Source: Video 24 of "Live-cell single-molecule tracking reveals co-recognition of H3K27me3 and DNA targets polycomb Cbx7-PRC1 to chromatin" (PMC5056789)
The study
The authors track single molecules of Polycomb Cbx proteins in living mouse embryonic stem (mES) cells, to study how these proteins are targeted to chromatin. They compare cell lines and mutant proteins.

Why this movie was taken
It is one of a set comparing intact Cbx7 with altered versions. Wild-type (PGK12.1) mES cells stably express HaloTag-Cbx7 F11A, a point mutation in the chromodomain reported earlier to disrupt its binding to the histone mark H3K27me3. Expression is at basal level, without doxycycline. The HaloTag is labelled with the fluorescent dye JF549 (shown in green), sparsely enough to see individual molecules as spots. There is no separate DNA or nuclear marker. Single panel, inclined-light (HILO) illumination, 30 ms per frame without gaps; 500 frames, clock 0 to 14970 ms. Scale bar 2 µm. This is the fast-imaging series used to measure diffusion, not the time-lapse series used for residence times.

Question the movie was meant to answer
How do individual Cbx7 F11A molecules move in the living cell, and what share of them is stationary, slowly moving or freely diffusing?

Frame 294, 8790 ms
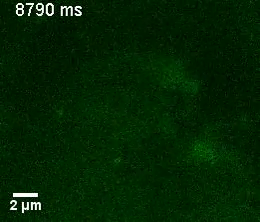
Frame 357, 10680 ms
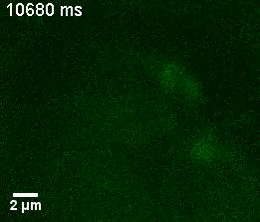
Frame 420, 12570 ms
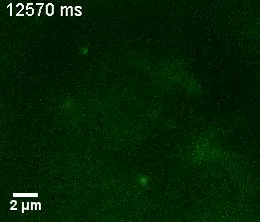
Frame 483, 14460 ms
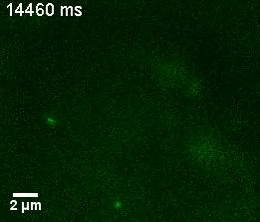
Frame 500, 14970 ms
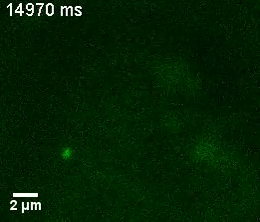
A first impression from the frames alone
Fast motion, a 0.2 s tight stop, then motion again in one molecule. Seen: the molecule moves up to 0.9 µm per 30 ms, holds within about 0.1 µm from 14670 to 14850 ms while bright and in focus, then moves by up to half a micron per frame. Inference: a run of small steps like this is unlikely under simple diffusion even at 1 µm²/s, so it probably marks a brief contact. The aromatic cage is damaged, so the contact would need another route (RING1B, DNA) or leftover mark reading. It is too short to appear as long residence and may be a nonspecific sampling event of target search.

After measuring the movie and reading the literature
A Polycomb molecule stops briefly, then moves again
In one movie, one moving Cbx7 molecule with a damaged histone-mark reader stops within about a tenth of a micron for 0.2 seconds and then moves on; the stop is real and fits brief chromatin contact already expected for these proteins, but what it touches was not tested.

Cbx7 brings Polycomb PRC1 to chromatin, partly by reading H3K27me3; F11A damages that reader. The claim concerns one event: one F11A molecule in one cell moved fast, stopped for 0.2 s, and moved again.

What could not be shown comes first. The HaloTag-NLS movie, the control that could refute a contact, has 2 mobile tracks and cannot decide. A switching model describes the track no better than unordered mixing of small and large steps, and across the movie small steps are not significantly clustered (P 0.19 and 0.08). No equally tight stop was found in the three other Cbx7 movies counted. There is no DNA marker.

The observation itself holds. The spot is followed through 37 consecutive frames, takes steps of up to 0.95 µm, stays within 0.08 µm of one point over frames 490-496, and leaves with a 0.48 µm step. During the stop its steps approach those of H2A-HaloTag. Frames are not repeated and noise is independent between frames. Apart from a second lobe in frame 490, no other spot lies within 4.6 µm from frame 484 to 497. The lobe and main spot together carry roughly one molecule's light, as if it were caught within one exposure. Brighter, broader spots in 497-500 leave some room for a second molecule.

Simple diffusion at the track's own speed gives so tight a stop in fewer than 1 in 10,000 simulated tracks. Simulated molecules that never switch, passed through the same linker, gave 0.28 flanked stops per movie against 4 seen. Looser stops also exceed this in Cbx7 and Cbx7 lacking its chromodomain but not in the CD-ATL deletion. That would fit DNA contact, but the contrast vanishes when crowded events are removed or thresholds change, with one cell each.

A brief chromatin contact is the best reading, at about 0.6; tight trapping without binding is the main rival. The partner and route are untested.

The source paper already gives F11A a 17% bound class, an intermediate class ascribed to non-specific contact or confinement, and transient binding of 0.82 s, and warns that averaging can hide transitions. Figures opened show no switching track. A later Cbx7 paper models search as repeated brief contacts, the shortest perhaps undetected. What is left is a clear single example of expected behaviour.

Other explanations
1. Slow or confined phase without binding (about 0.2). For: apparent D 0.065; at D=0.1 a 7-frame window is this tight 1.3% of the time, at 0.03 17%; switching not better than mixing. Against: steps near those of H2A. Trapping within 0.1 µm and binding cannot be separated at 30 ms.

2. Two molecules, the mover vanishing as a bound one appears (about 0.12). For: the second lobe in 490; integrated light 6000-7200 with broad or double spots in 497-500. Against: nothing else within 4.6 µm in 484-489 and 491-497; amplitude continuous.

3. Chance, defocus or heavy-tailed steps in fast diffusion (about 0.08). For: 13 of 36 steps are <=0.15 µm and scattered along the track; shuffle P 0.02 here, 0.08-0.19 movie-wide. Against: single-D simulation and the linked simulation, which, however, model no vertical escape.

4. Codec or repeated frames: excluded.

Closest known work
Nearest: PMC5970213 (opened). Cbx7 search in mES cells as repeated short non-specific contacts before a specific site; says very brief contacts may not be detected. Left as new: a visible 0.2 s stop in one F11A track, n=1.

PMC5056789 (source, opened): same protein and cells; population fractions and 0.82 s transient binding; no switching within tracks.

PMC7873255 (opened): PRC1 bound, slow and fast states in mES cells; CBX7 18% bound; no F11A in the passages read.

PMC10575952 (opened): p53 alternates fast diffusion with compact sampling of ~100 nm domains; cites guided exploration for CTCF and Cbx2. Other proteins.

PMC6411926 (search result only): CBX8 chromodomain engages DNA and H3K27me3.

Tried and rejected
Duplicated frames and codec freezing: none. Lasting-state switching: not better than unordered mixing. Shuffle over the movie: not significant. NLS control: too few mobile tracks. Lower stop rate in deleted CD-ATL: not robust. Long stops in crowded movies: only weakly above linking error (Cbx7 >=6 steps 2 against 0.47, P=0.08; deleted CD 3 against 0.58, P=0.03). Equally tight stops elsewhere: 0 in three movies. Reuse of the site: bright only in frames 66, 74 and 156 earlier. The linked simulation gave fewer mobile steps than seen (169 against 234 for F11A; 162 against 383 for Cbx7), so its expected counts are somewhat low. Not done: more cells, pooled F11A tracks, rescaled pixel size.

